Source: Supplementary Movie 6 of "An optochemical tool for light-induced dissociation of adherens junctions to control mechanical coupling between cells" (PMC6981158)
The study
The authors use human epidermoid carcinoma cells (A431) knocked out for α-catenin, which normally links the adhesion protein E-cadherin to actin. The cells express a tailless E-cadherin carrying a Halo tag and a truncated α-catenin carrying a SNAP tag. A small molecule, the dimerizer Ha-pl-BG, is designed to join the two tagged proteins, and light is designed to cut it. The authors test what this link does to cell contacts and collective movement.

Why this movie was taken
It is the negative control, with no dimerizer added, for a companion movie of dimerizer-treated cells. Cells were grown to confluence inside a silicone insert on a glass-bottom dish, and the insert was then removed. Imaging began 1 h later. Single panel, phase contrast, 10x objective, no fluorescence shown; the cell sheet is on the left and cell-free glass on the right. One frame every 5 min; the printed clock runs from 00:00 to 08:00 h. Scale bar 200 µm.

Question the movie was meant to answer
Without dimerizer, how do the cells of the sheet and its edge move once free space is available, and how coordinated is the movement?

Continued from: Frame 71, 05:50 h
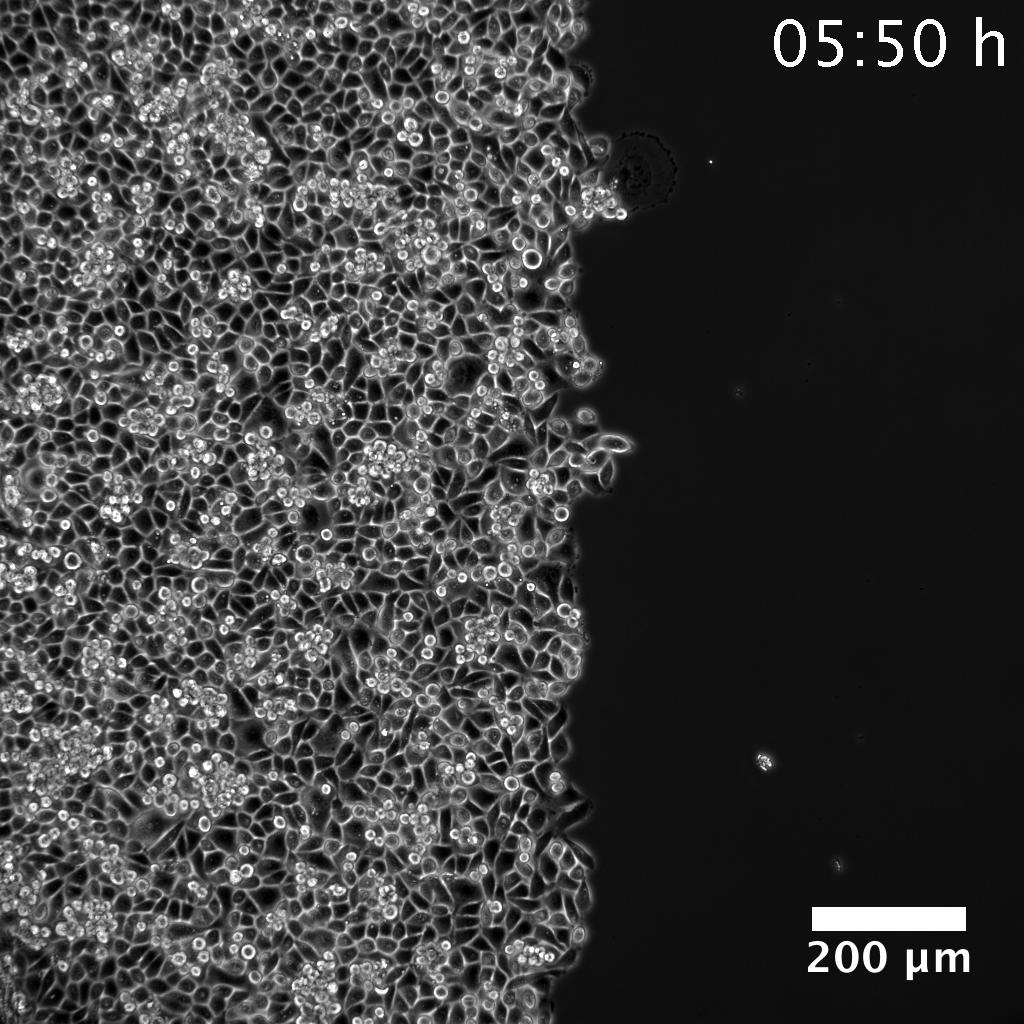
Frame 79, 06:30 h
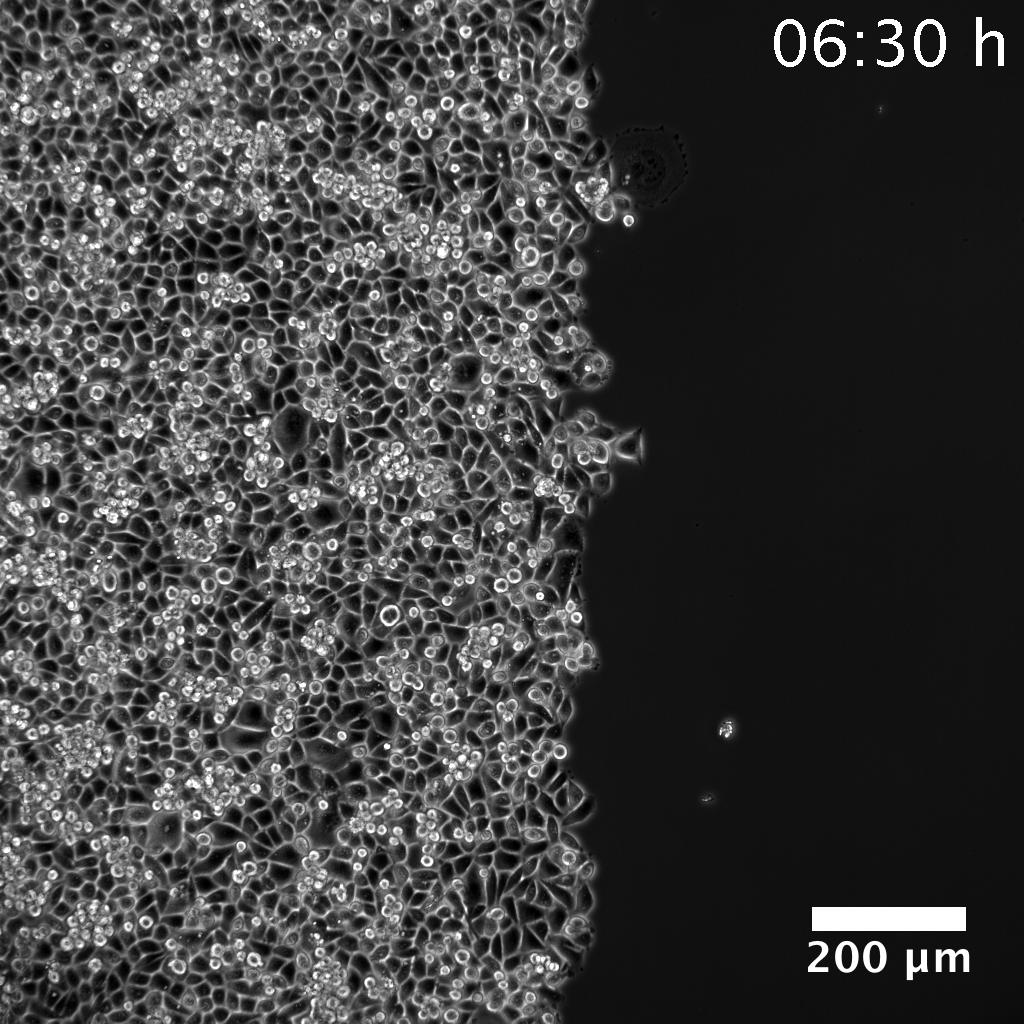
The front keeps advancing through separately crawling cells, and the leader is now outpacing the small group behind it. Its ruffled margin and body each moved about 10 to 15 µm, while the bright rounded cells at its rear made no clear forward progress and partly spread apart. This weakens any idea that the leader was towing them.

At the mid-border protrusion, the foremost cell changed from an oval into a fan with a broad front and reached about 10 to 15 µm farther, consistent with polarised actin protrusion. A narrow waist still joins it to the cells behind, which have drawn closer together. Elsewhere the border gained about 0 to 15 µm.

Deeper inside, one cluster moved about 15 µm away from the free space while another moved about as far toward it, but backward motion is the exception. Cells within 400 µm of the edge drifted forward by about 7 to 8 µm on average, those deeper by 4 µm, and fewer than one in ten spots moved back. The very large cell that rounded near the front is still a sphere, with dark internal bars that are probably condensed chromosomes in mitosis. Farther from the edge another large cell rounded by 06:05 and also remains spherical. Another very large cell has become broader, probably spreading as neighbours rearranged.

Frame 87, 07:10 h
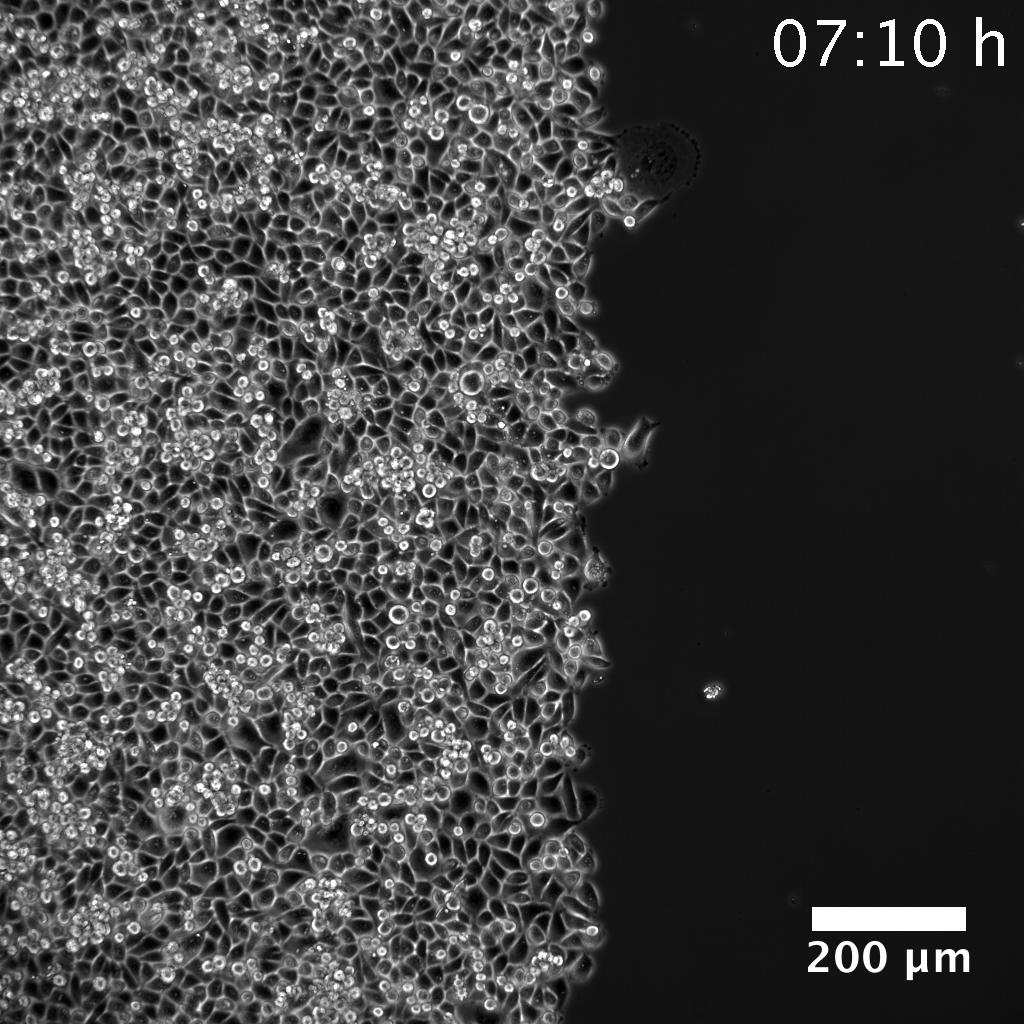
The front is still advancing through individual crawlers. The leader's margin and body each moved about 15 to 20 µm; this time the rounded cluster at its rear kept pace, and a spindle-shaped cell or process now lies along its flank. That could be local attachment, or cells crawling or riding behind it, but there is still no broad cohort. At the mid-border protrusion, the foremost cell turned from a fan into a crescent. Its contact with the cells behind has narrowed, but its bright rim hides whether it has let go. Elsewhere along the edge, a broad cell contracted into a granular, rounded body by 06:55.

Inside the sheet, very large cells are passing through division. One flat cell near the front drew into a bright sphere within about 10 minutes, by 06:40, probably mitotic rounding. A second, round since 05:50, became lobed at 07:05 and had split into at least two rounded bodies by 07:10; its lumpiness is better read as cleavage than as death. The sphere that formed by 06:05 has not divided, an unusually long arrest if it is in mitosis. The layer stayed closed. Cells drifted toward the free space by about 5 to 7 µm on average at every depth, while some barely moved or went back: a shared slow drift without a common pace, perhaps from crowding or weak residual adhesion.

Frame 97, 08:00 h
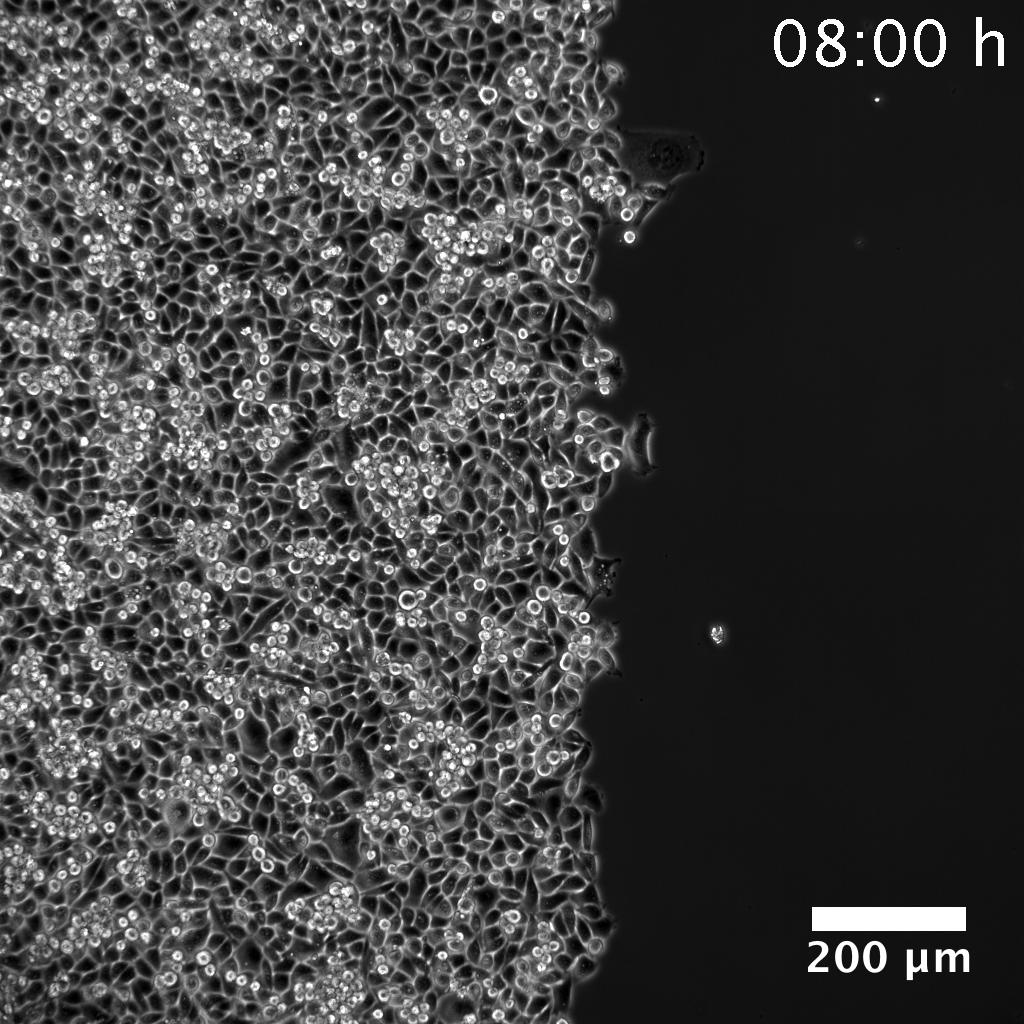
The sheet ends the movie still creeping, but its two most advanced cells have stalled. The leader's outer margin gained only about 5 µm while its body moved about 10 µm, and in the last 10 minutes its broad lamella narrowed to a short ruffled tip, probably through local retraction or turning. The rounded cluster at its rear made no clear advance, so last interval's shared movement was brief. The mid-border crescent broadened again into a fan around 07:25, clearly touching the cells behind, and then stretched parallel to the border with a cell pressed against its rear. It therefore lost its outward polarity but has not demonstrably left the sheet.

Elsewhere the border gained about 5 to 20 µm, and the granular edge cell re-spread into a star shape, so its rounding was reversible.

Inside, the very large cell that rounded at 06:40 became three-lobed at 07:50 and cleaved into three bodies by 07:55, probably a multipolar division. These products stayed beside small rounded cells already there, so part of the clustering comes from daughters that do not spread or separate quickly. Average forward drift was about 7 to 10 µm within 400 µm of the edge and 4 µm deeper, with large differences between neighbours. Overall, these cells drift the same way with little coordination and no cohort forms behind a leader, but only comparison with dimerizer-treated cells can attribute this to the missing link.

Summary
These A431 cells lack α-catenin, and without dimerizer nothing joins their tailless E-cadherin to the truncated α-catenin, so contacts should transmit little pull. Crawling by actin protrusion and substrate adhesion remains possible, and that is what the sheet shows. At 00:00 the border was straight. By 01:00 one edge cell had spread a lamella, and it then migrated, its margin reaching roughly 200 µm beyond the starting border by 08:00, while most of the border gained about 70 to 120 µm. Protrusions elsewhere started, stalled or rounded up separately. The foremost mid-border cell rounded repeatedly from 03:10, re-spread undivided after 04:50, fanned out by 06:30 and finally lay parallel to the edge, without clearly leaving it. Behind the front, forward drift began next to the edge and reached back several hundred micrometres by about 02:50; over 8 h it added up to roughly 80 µm near the front and 30 µm deep inside, with large differences between neighbours. Some rounded cells divided, including very large ones that split three ways, and others blebbed and probably died, yet the layer stayed closed, so crowding, division and cell spreading probably suffice to keep it covered.

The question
The sheet moves slowly toward the free space, sharing a direction but not a pace. The leader never recruited a broad cohort (02:50, 04:25, 06:30, 08:00), small cells behind it kept pace only intermittently, and edge cells protruded at separate sites. Inside, drift was absent deep in the sheet in the first hour; later about two thirds of tracked spots moved forward by more than 3 µm per interval and about one tenth moved back. Neighbouring regions about 60 µm apart deviated from the average almost independently (correlation 0.1 to 0.25 per hour). In the companion movie of treated cells the same measurement gave 0.3 to 0.5, with a similar or slightly slower average drift. Coordination, more than mean speed, is thus what differs. This is one movie per condition, and rounded cells on top of the layer disturb the tracking, so it supports but does not prove that the missing link is the cause.

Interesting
First, very large flat cells divide abnormally. One rounded at 03:35 and cleaved into three at 04:50; another rounded at 06:40 and cleaved into three by 07:55; a third, round from 05:50, had split by 07:10. Multipolar spindles in polyploid cells are the likely reason, as seen in other cancer lines (PMC6721694). I am fairly sure of the three-way splits, less of ploidy; histone and tubulin reporters would test it. The leader is also unusually broad and flat, so polyploid cells with more substrate adhesion might be suited to leading, but with one leader confidence is low.

Second, rounded cells lie in compact clusters, more conspicuous at 08:00 than at 00:00, despite the missing link. Some form when daughters stay round and together after division. Residual adhesion through E-cadherin ectodomains or desmosomes, or passive crowding, could hold them. Live/dead dyes, confocal sections, and calcium removal or E-cadherin-blocking antibody would help.

Third, the mid-border cell rounded, stretched and rounded again between 03:10 and 04:50, then re-spread as one cell, and a granular edge cell did much the same between 06:55 and 07:25. Rounding at the edge is therefore not always division or death. Reversible actomyosin contraction with weak attachment is plausible, failed mitosis an alternative; a histone reporter and myosin inhibition would separate them.

